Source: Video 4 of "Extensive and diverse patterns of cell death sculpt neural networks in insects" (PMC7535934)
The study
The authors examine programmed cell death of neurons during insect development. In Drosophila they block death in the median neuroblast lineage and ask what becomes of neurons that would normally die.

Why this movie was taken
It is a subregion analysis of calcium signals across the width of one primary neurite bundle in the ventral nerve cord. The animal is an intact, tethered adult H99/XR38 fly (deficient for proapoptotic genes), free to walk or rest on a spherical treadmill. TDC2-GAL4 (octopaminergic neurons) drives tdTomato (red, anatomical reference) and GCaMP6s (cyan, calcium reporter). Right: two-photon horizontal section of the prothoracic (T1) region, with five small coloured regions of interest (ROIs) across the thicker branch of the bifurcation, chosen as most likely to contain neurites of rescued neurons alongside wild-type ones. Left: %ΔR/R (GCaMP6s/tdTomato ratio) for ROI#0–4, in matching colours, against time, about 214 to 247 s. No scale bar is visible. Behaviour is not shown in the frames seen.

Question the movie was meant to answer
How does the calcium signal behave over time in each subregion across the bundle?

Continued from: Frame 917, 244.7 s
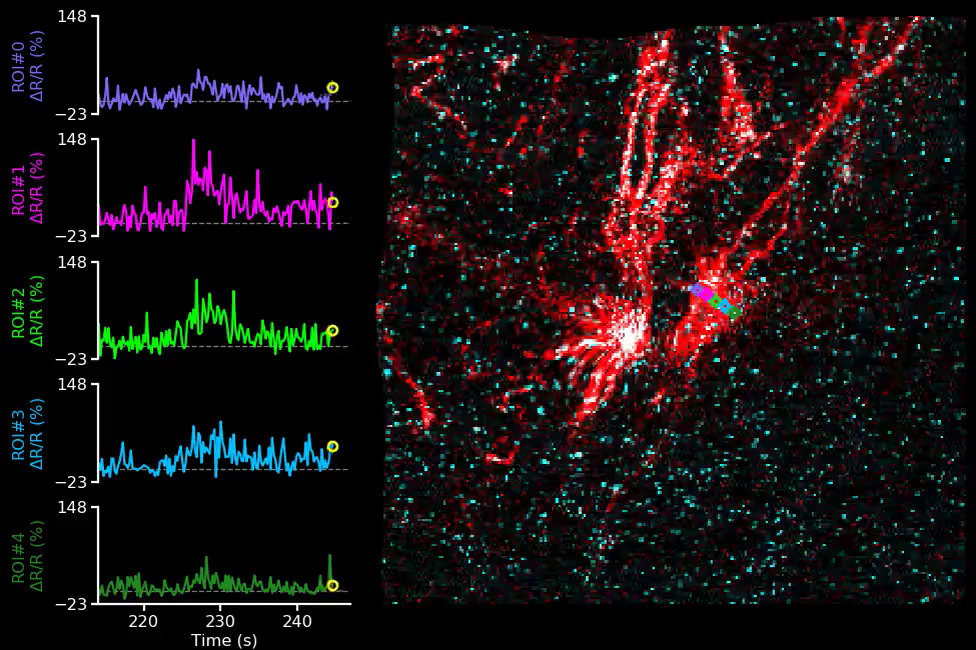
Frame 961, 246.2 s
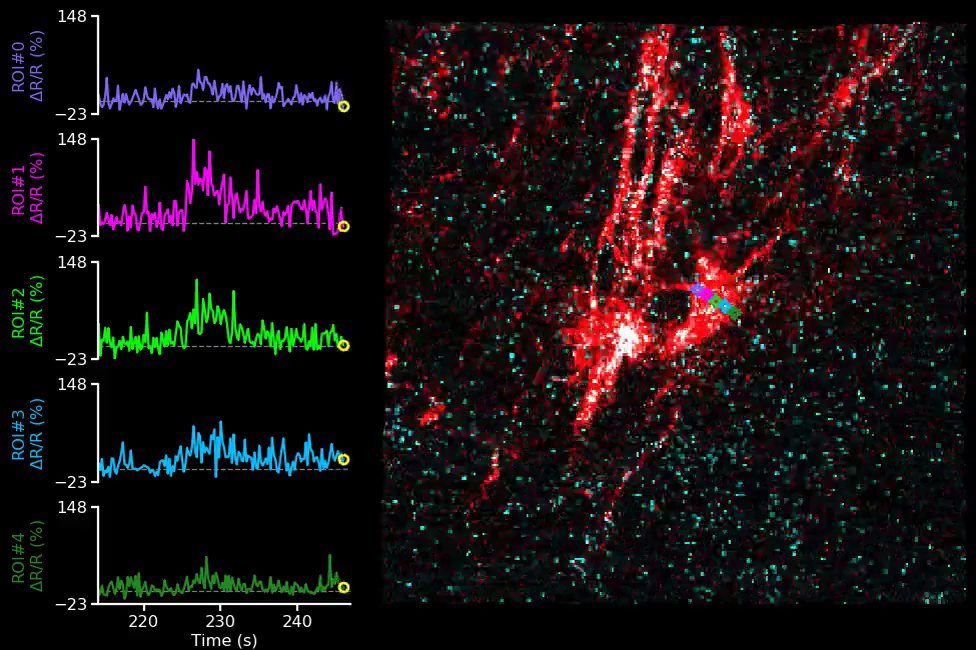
The octopaminergic bundle shows no second strong calcium episode: the rise across its width at 244.7 s does not persist, so displacement or noise explains it better than a new burst in these neurites. ROI#1 falls to about −20% around 245.0 to 245.5 s, rebounds to about 25% near 246.0 s and ends just below baseline. Falling that far below rest probably means the region sampled different tissue, not that calcium dropped. ROI#0 ends slightly below baseline, ROI#2 at baseline, ROI#4 just above it and ROI#3 near 15–20%, all within resting jitter.

Elsewhere the picture is less settled. GCaMP6s relative to tdTomato stays roughly a third above rest along the tracts and about half above it along the lateral branch, continuing the weak rise that began before the shift. Some octopaminergic neurons may be firing modestly, but different neurites are now in view.

The tissue slides partly back. The processes radiating from the midline lose definition, the curved lower end of the thicker branch again reaches toward the midline, and the fine process between ROI#0 and the longitudinal tracts reappears. The side neurites toward the lateral branch fade by 246.2 s, so the fly is probably still moving.

The movie so far therefore holds one strong episode and a weak one near 240 s, neither of which separates rescued from wild-type neurites.

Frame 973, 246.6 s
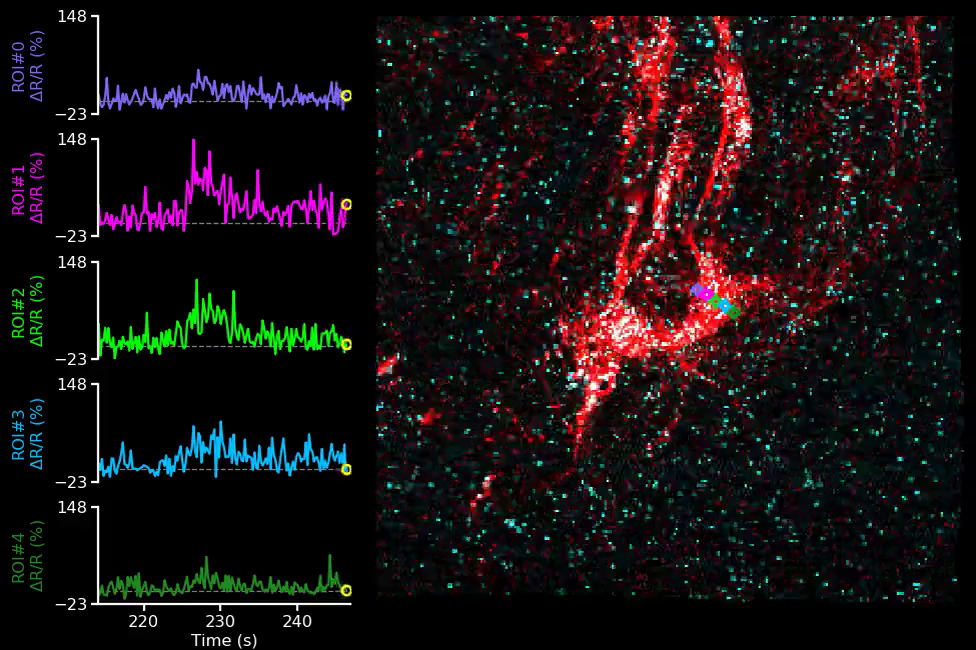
The octopaminergic bundle stays at rest in these few tenths of a second, with no calcium rise shared across its width. ROI#1 climbs steadily from just below baseline to about 35%, but ROI#3 peaks near 40% and drops back to baseline, too fast a fall for GCaMP6s. ROI#0 ends near 10%, and ROI#2 and #4 end at about baseline. A late local event in ROI#1 cannot be excluded, but it is within that region's resting jitter.

The tissue is still moving. It first comes back to the arrangement seen at rest, then moves on abruptly: by 246.6 s tdTomato shows a continuous curved link from the midline to the thicker branch and a process from the top of the bundle toward the longitudinal tracts, while the fine process beside ROI#0 is lost. This is the arrangement seen during the main calcium episode, around 227 and 231 s, so the fly may have taken up a similar posture or movement. The central ratios in the bundle were far higher then than now, so this plane alone does not produce a high ratio there. One shared episode remains the only strong response, and rescued neurites cannot be singled out.

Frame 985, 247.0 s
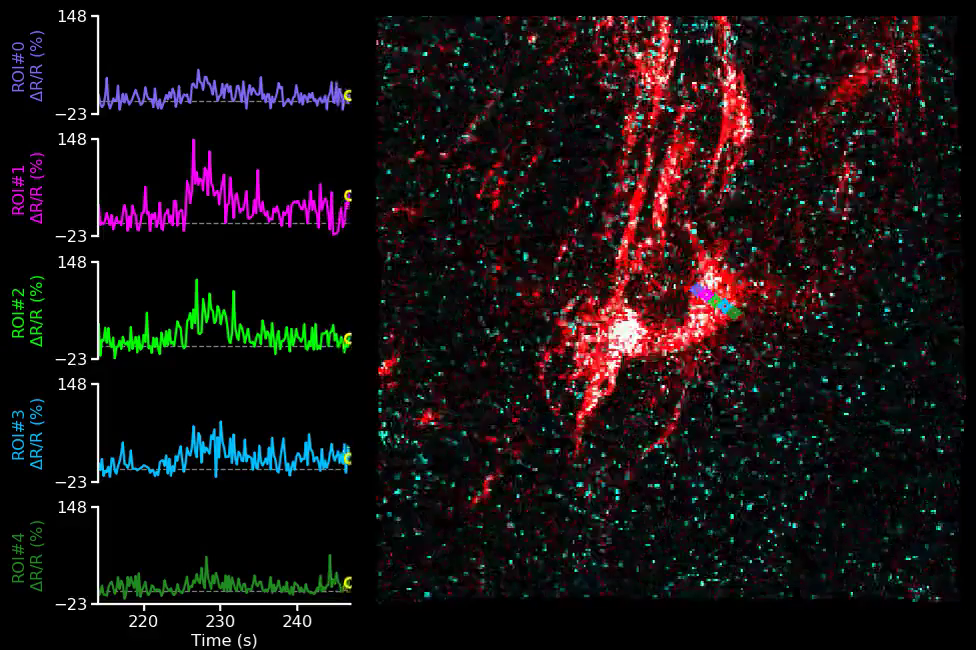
The octopaminergic neurites end the recording with a modest rise on one side of the bundle, too brief to count as a second strong episode. ROI#1 dips slightly, climbs to nearly 50% at 247.0 s and is back near 15% in the last frames, again faster than GCaMP6s would release calcium. Its neighbours do not follow consistently: ROI#3 rises to about 35% and falls to about 20%, ROI#2 and #4 reach only about 15%, and ROI#0 reaches about 10–20%.

At 247.0 s the midline junction becomes a compact spot strong in both tdTomato and GCaMP6s. GCaMP6s relative to tdTomato is also raised by about a third to a half along the junction and tracts, well below the doubling of the main episode. A weak new rise in calcium is possible, but labelled membrane entering the plane could contribute, because the process from the top of the bundle fades while the tissue still lies away from its resting position. The recording stops too soon to decide.

The subregions thus shared one strong episode, from about 226 to 236 s, strongest in the centre. Rescued neurons may have contributed, but their neurites cannot be separated from wild-type ones here.

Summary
Octopaminergic neurons of the ventral nerve cord send bundled neurites from the midline into branches. Firing lets calcium in, GCaMP6s reports it, and the ratio to tdTomato partly corrects for movement. In this H99/XR38 adult, neurites of cells that would normally die probably lie beside wild-type ones.

From 214 to about 225 s the bundle was near rest, with only brief, mostly unsynchronised peaks. From about 225.5 s, ROI#1, #2 and #3 rose together while GCaMP6s brightened along the midline junction, tracts and lateral branch, probably because many neurons fired; the tissue shifted only about half a second later. ROI#1 peaked near 148% at about 226.5 s, ROI#0 joined at about 30–40% and ROI#4 at about 20%. The rise held as a ragged plateau until about 229.6 s, declined to a weak level by 233 s, and ended with a joint drop near 236 s. Afterwards the bundle stayed near rest, apart from a weak rise at 239–241 s, clearest in ROI#1 but shared by the tracts and lateral branch, and brief swings around a sharp tissue shift at 244.7 s. A weak rise in the tracts and lateral branch began before that shift and was not clearly sustained in the bundle.

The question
The movie answers this partly. All five subregions share one slow calcium episode, from about 226 to 236 s. Averaged over its first three seconds it is largest in ROI#1 (about 80%), then ROI#2 (55%), ROI#3 (40%), ROI#0 (30%) and ROI#4 (20%), against 4–10% at rest. The traces at 226.0 and 233.1 s show the onset and decline, and those at 247.0 s show no second strong episode. Activity across the bundle is what functional rescued neurites firing with wild-type ones would produce. However, each region may mix several neurites, none is identified as rescued, and the tissue moves, so wild-type neurites alone could explain it. One strong episode cannot establish a reliable order or independence between regions.

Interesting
1. The response is graded across the bundle, from ROI#1 to the weak ROI#4. Neurites may differ in firing or calcium entry, or the ROI#4 edge may contain less labelled membrane. I am fairly sure of the gradient here, but not its cause. Sparse labelling of single neurons, with repeated episodes, would test it.

2. Calcium begins to rise before the tissue shifts, by about half a second near 226 s and, weakly, by about a second before 244.7 s. The signal is therefore not simply a product of displacement, and the neurons may be recruited as a movement is prepared or begins. In another recording from this study, calcium in such a bundle rose with puffs of carbon dioxide, stayed high during walking and rose less during brief movements, and in other insects subsets of unpaired median neurons are recruited in different motor acts [PMC5867341]. My confidence is moderate in the order near 226 s and low in the behavioural link, because behaviour is not shown here. Aligning many episodes to treadmill and leg tracking, with a calcium-insensitive control fluorophore, would test it.

3. The episode takes about six seconds to decline. In that other recording the signal reached baseline within about two seconds of the fly stopping walking, so tapering firing is likelier here than slow clearance. My confidence is moderate, since the two recordings show different fields of view and perhaps different flies. Electrical recording, or brief optogenetic stimulation while imaging calcium, would separate the two.

